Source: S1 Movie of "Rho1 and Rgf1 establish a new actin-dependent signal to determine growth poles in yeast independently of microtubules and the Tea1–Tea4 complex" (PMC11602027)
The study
The authors use live imaging, genetics and biochemistry in Schizosaccharomyces pombe, a rod-shaped yeast that grows at its ends, to test how Rgf1 (an activator of the GTPase Rho1), the polarity protein Tea4, microtubules and actin contribute to choosing growth sites.

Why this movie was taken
It is the wild-type control, to be compared with a matching movie of cells lacking Rgf1 (S2 Movie). The cells carry Tea4-GFP (green), which reports the position of the polarity protein Tea4, and mCherry-Atb2 (red), which labels alpha-tubulin and so microtubules. Single panel, two colours merged, several cells in the field. No drug or stress treatment is mentioned. Each frame is a maximum-intensity projection of 6 planes 0.5 µm apart. The caption gives one picture every 20 s for 8 min (24 frames in the file); the main text says every 15 s for these time-lapses, so the interval is slightly uncertain. No clock is printed. Scale bar 2 µm.

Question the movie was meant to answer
Where is the Tea4 signal over time, how does it behave relative to the microtubules, and does its amount at any place in the cell change?

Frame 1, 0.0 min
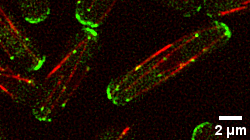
Fission yeast uses microtubules to tell its growth machinery where the cell ends are. In interphase, bundles run lengthwise with their dynamic plus ends facing the tips. Other work shows that Tea4 travels on these plus ends with Tea1, is released when a microtubule reaches the tip, and is held in the cortex by anchors such as Mod5. There it helps recruit the formin For3, which assembles actin cables for growth, and the phosphatase Dis2, which helps position Pom1. Rgf1 activates Rho1, which promotes wall synthesis and acts on actin. This wild-type movie sets the baseline for asking whether Tea4 stays at the ends without Rgf1.

The one cell seen whole, about 12 µm long, is in interphase, with several mCherry-Atb2 bundles along its axis and no spindle. Tea4 caps both its ends, so both are marked, though one frame cannot show whether both are growing. Tea4 dots also sit along bundles and at some microtubule ends, as expected of cargo in transit. The shorter neighbour is less even: Tea4 is dense at the end touching another cell and sparser, in dots, at the opposite end. The touching pair may be recently separated sisters, but neighbours in chance contact would look similar.

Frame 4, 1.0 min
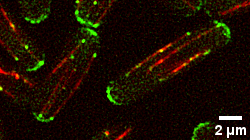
Microtubules are carrying Tea4 toward both ends while the caps outlast the filaments that reach them. In the shorter cell, Tea4 dots ride the two opposite ends of what appears to be one bundle. One advances about 1.5 µm to join the sparser end, the other about 1.2 µm toward the touching end. These speeds fit known plus-end growth, and outward growth both ways fits antiparallel bundles. In the long cell, another dot tracks a microtubule into one cap.

At the long cell's opposite end, two Tea4 dots that lay about 1 µm from the cap are gone by 0.3 min and a gap in the cap has filled, which fits unloading. The microtubules there then withdraw, two of them by about 3 µm within 20 s. This is faster than the growth seen and points to catastrophe; one then begins extending again with Tea4 at its end. The Tea4 cap there remains bright, so its short-term retention does not need continuous microtubule contact, probably reflecting cortical anchoring. The shorter cell's sparse end now looks more continuous, perhaps from delivery, but a lasting gain is unproven.

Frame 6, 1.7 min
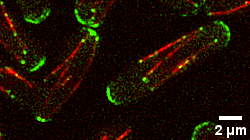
Delivery is continuing while individual microtubules keep switching between growth and shrinkage. In the shorter cell, Tea4 travels as successive dots toward the touching end: the leading one joins the cap and the next follows behind it. Along the cell side, another dot advances about 1.4 µm to the cap's edge, slowing as it arrives. Its microtubule is now bowed, probably because it keeps growing against the curved cortex.

In the long cell, two bundles extend Tea4-bearing ends about 1 µm toward the previously vacated tip, while a third retracts about 1.7 µm. At the opposite tip, the filament that reached the cap loses visible contact as a neighbouring bundle approaches. Both Tea4 caps persist with no microtubule clearly touching them, extending the evidence for cortical retention to both ends.

The shorter cell's sparse end is again a compact, dotted patch, so its earlier continuity was not a sustained gain.

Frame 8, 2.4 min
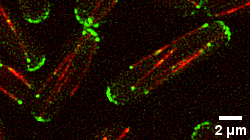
Tea4-bearing microtubule ends are now growing back toward the long cell's vacated tip while the opposite tip receives cargo. Three ends advance about 0.5–1.3 µm in 40 s but still stop well short of the vacated cap, which persists without visible microtubule contact. At the opposite tip, a dot reaches the cap, which then looks clumpier on that side, and a second dot follows behind. This fits local deposition, though brightness flicker could contribute, so a lasting gain remains unproven.

Shrinkage is again faster than growth: a middle microtubule in the long cell appears to lose about 3 µm within 20 s, although overlap with its neighbour makes the length uncertain. In the shorter cell, the bowed side microtubule retracts about 2.5 µm from the sparse end while its other end stays near the touching end. Another Tea4 dot advances about 1.5 µm toward the sparse end, and the trailing dot joins the touching end. The sparse patch survives the retraction without clearly growing, consistent with cortical retention.

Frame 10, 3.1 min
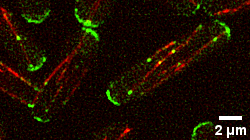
Interphase microtubules are being replaced from within their bundles, so Tea4 delivery continues when a leading filament fails. In the long cell, the bundle nearest the side shortens from about 7.4 to 2.7 µm within 40 s, losing its Tea4-tipped extensions at both ends. A younger Tea4 dot inside it keeps moving toward the vacated tip at about 1.5 µm/min and becomes its new leading end. The middle bundle's Tea4-tipped end stalls after 20 s, still short of that tip, whose cap persists. Toward the opposite tip this bundle suddenly appears about 2.4 µm longer, too fast for the growth seen here, so realignment with a neighbouring filament is more likely. Below it, a Tea4 dot advances about 0.7 µm along a microtubule that now reaches the cap.

In the shorter cell, the side microtubule leaves the touching end within 20 s, while its other end, which retracted earlier, regrows about 0.9 µm, consistent with rescue. Tea4 at the touching end settles from dots into a smoother band and survives this loss of contact. The sparse patch shows no sustained gain.

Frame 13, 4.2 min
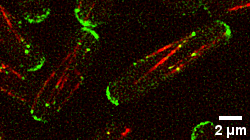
Tea4 cargo is reaching cell ends while failed microtubules are replaced or regrown. In the long cell, a Tea4 dot advances about 0.9 µm over 40 s and merges with the cap it was following. The side bundle that collapsed earlier now lengthens from about 2.7 to 5.7 µm, with Tea4 at both ends. This fits rescue or growth of surviving antiparallel microtubules. In the middle bundle, the Tea4-tipped end nearest the supplied cap retracts after 3.5 min, but younger dots keep advancing behind it.

Toward the vacated tip, this bundle's stalled Tea4 dot vanishes by 3.8 min. Its filament has extended slightly, then retracts about 1 µm by 4.2 min. As the dot vanishes, a clump at that cap's flank is brightest, about 1.4 µm from the dot's last position. Crossing that gap in 20 s needs about 4 µm/min, the growth speed reported elsewhere (PMC6216294), so delivery is possible. It is not secure: the clump had been building since 2.8 min and visible tubulin stopped about 1 µm short.

In the shorter cell, a dot slides about 0.5 µm along the cortex to the edge of the sparse patch, broadening it on that side. Another moves about 1.2 µm toward the touching end, whose band stays strong. Whether the broadening lasts is unproven.

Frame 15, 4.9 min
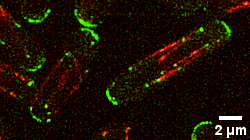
The long cell's microtubules are swapping roles: one facing the vacated tip collapses while others grow toward it. The middle bundle's end, which lost its Tea4 dot earlier, shrinks about 3 µm within 20 s, then stops at its brighter segment. That segment may be an antiparallel overlap; in other work, the CLASP Cls1 sits at such overlaps and is essential for rescue there (PMC4618306). Below it, a Tea4-tipped end advances about 1.9 µm over 40 s with a second dot behind, and the side bundle extends at both ends (0.6–0.8 µm). None visibly reaches the vacated cap, which persists. Toward the opposite tip, a dot advances about 1.4 µm. That cap loses its recent clump and looks smoother, but so do neighbouring caps, so focus or flicker may contribute.

In the shorter cell, one dot comes within about 0.5 µm of the touching end but remains distinct from its cap. Another moves about 1.2 µm to the sparse patch's far edge as the opposite-side microtubule withdraws about 1 µm. The patch now spans more cortex, as separate dots, without clearly brightening.

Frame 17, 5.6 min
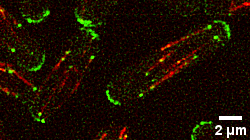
Microtubule rescue restores Tea4 transport in the long cell while another route fails. The middle bundle's collapsed end regrows about 1.7 µm from its bright segment in 40 s, with Tea4 back at its end. This fits rescue at a stabilised overlap, though new nucleation is possible. Meanwhile the side bundle loses its Tea4-tipped extension toward the vacated tip, shrinking about 2 µm in 20 s and then 1 µm more. The lowest bundle's Tea4 dot advances about 1 µm and is still 2 µm from the vacated cap, which persists.

Toward the opposite tip, three dots advance 0.7–1.6 µm. One nears the cap as visible tubulin ends about 1.5 µm behind it, so it may have been left behind, or its filament is too faint to see.

In the shorter cell, a dot rides about 0.9 µm to the sparse patch and another moves 1.3 µm toward the touching end. The patch is nevertheless narrower and dimmer along one side, so its earlier broadening did not last.

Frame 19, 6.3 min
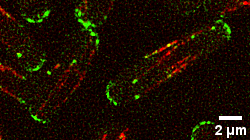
The microtubules that collapsed last interval in the long cell are rebuilding, so several Tea4 routes toward its vacated tip are active again. The side bundle regrows about 1.6 µm with Tea4 back at its end, and the middle bundle's Tea4 dot advances about 1.2 µm. The lowest dot gains only about 0.4 µm. All stop at least about 2 µm short of the cap, which now looks longer on one side without visible delivery, so focus or lateral redistribution are possible causes. At the opposite tip, a dot reaches the cap's edge, halts and dims, which fits unloading.

In the shorter cell, a dot travels about 1.4 µm and joins the touching end, extending Tea4 along its flank. Another merges with the sparse patch, now a compact band. The side bundle facing the neighbouring cell collapses within 20 s to a short remnant. A Tea4 dot then appears about 0.9 µm from it toward the sparse end, probably on a regrowing filament too faint to see, though it could be detached.

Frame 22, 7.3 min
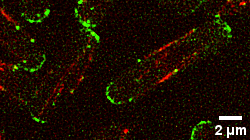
The long cell is closest yet to resupplying its vacated tip, though most of its other microtubule routes fail in the last 20 s. The lowest bundle's Tea4 dot creeps about 0.6 µm along the curving cortex, with faint tubulin behind it. It now lies about 1 µm from the cap's edge, partly because the cap reaches slightly further that way, but it has not visibly joined. The middle bundle's Tea4 dot pauses about 2 µm short, then largely disappears as its filament fades, which fits catastrophe before delivery. The side bundle's leading dot advances about 1 µm, then is lost or slips back.

Toward the opposite tip, the side bundle carries a dot about 1 µm, stalls, then withdraws to about 2 µm from the cap, which persists, though patchier.

In the shorter cell, the dot near the collapsed remnant moves about 2.2 µm toward the sparse end in 40 s, favouring transport on a faint filament over drift. It then vanishes without visibly enlarging the patch. Another dot travels about 1.7 µm toward the touching end, whose flank is now more continuous.

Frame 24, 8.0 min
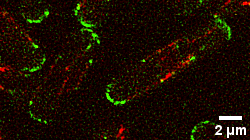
Microtubules now clearly resupply the long cell's vacated tip. The lowest bundle's Tea4 dot, with faint tubulin behind it, merges with the cap by 8.0 min. The cap brightens and lengthens along that flank, while its pole stays dimmer than at the start. At the opposite tip, the side bundle carries Tea4 about 0.9 µm in 20 s; the dot then disappears as tubulin nears the cap, which looks more continuous, suggesting unloading. Below it, another dot advances about 1.8 µm.

In the shorter cell, a filament withdraws about 2.4 µm from the sparse end, whose Tea4 is dimmer and spread as dots along more cortex. Another dot travels about 1.7 µm toward the touching end. The touching cells' Tea4 again separates into two facing arcs, as at the start, and this cell's own arc still exceeds its sparse end.

Over 8 min, Tea4 remains at both ends despite microtubule turnover, consistent with repeated delivery plus cortical retention. The vacated cap faded modestly by 7.3 min, before this delivery. The long cell's two caps are now about 0.2 µm further apart than at first, each having moved outward, so both ends are probably growing slowly.

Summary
Wild-type fission yeast marks its ends by combining intermittent microtubule delivery with a longer-lived cortical store of Tea4. At 0.0 min, the interphase long cell has Tea4 at both ends and on lengthwise microtubule bundles. Dots near one tip vanish by 0.3 min, probably unloaded, and by 1.0 min its microtubules have withdrawn; the Tea4 cap there persists. Tea4 dots ride growing ends outward at roughly 1–3 µm/min. Filaments shrink faster, losing up to about 3 µm within 20 s, then regrow or are replaced from within their bundles (3.1–6.3 min). The opposite tip receives dots at about 1.0, 2.4 and 4.2 min. The vacated tip has one possible resupply at 3.8 min and a clear one at 8.0 min, when a dot joins its cap and Tea4 extends along that flank. In the shorter cell, repeated arrivals change the sparse end's patch only transiently. Both of the long cell's caps move outward by about 0.1 µm, consistent with slow growth at both ends. Other work shows that Tea1, Tea4's partner, barely exchanges at tips within 5 min and that Mod5 promotes its stable clustering (PMC3094757); this movie shows neither molecule.

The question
The movie answers clearly on location and partly on amount. Tea4 occupies both ends of the long cell throughout (0.0, 2.4, 4.2, 6.3 and 8.0 min) and also travels on microtubule ends and along bundles. Caps outlast visible microtubule contact, most clearly at the long cell's vacated tip from 1.0 to 3.5 and 4.2 to 7.3 min. Amount changes modestly: the vacated cap loses about a fifth of its displayed Tea4 by 5.6–7.3 min, mostly at its pole, while the supplied cap falls only slightly. The 8.0 min delivery restores its displayed total at the flank, too late to judge persistence. A third cell's cap also fades after an arrival at 2.8 min, while another cell's cap holds steady. No end loses its mark. Bleaching, focus changes, saturated caps and apparent frame-by-frame contrast rescaling limit quantification. As the wild-type baseline, this movie alone cannot show what Rgf1 does.

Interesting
1. Microtubules repeatedly stall or shrink about 1.3–3 µm short of the long cell's vacated tip (2.4–7.3 min). In other work, interphase catastrophe is largely restricted to cell ends, partly because the Tea2/Tip1/Mal3 complex blocks it in the cytoplasm (PMC6216294), so local regulation or imaging stress might cause early failure. Confidence is moderate, because faint ends may be missed. Test by tracking more cells at lower light with a brighter plus-end marker such as Mal3.

2. One stalled end lost its Tea4 dot by 3.8 min, before its major collapse by 4.5 min. The dot may have been delivered to the cap, lost with the stabilising plus-end complex, or left focus. Other work finds that removing the cargo protein Tea1 barely changes microtubule dwell at cell ends (PMC6216294), so Tea4 loss is more likely a marker than a cause. Confidence is low, from one case. Test with fast imaging of Tea4 alongside Tip1 or Mal3.

3. Delivery at 8.0 min enters at the cap's flank and extends it there while the pole stays dimmer. Entry angle may therefore shape the Tea4 domain before redistribution. Confidence is moderate for flank entry, low for lasting effect. Test with photoconvertible Tea4, longer imaging and *mod5Δ* cells.

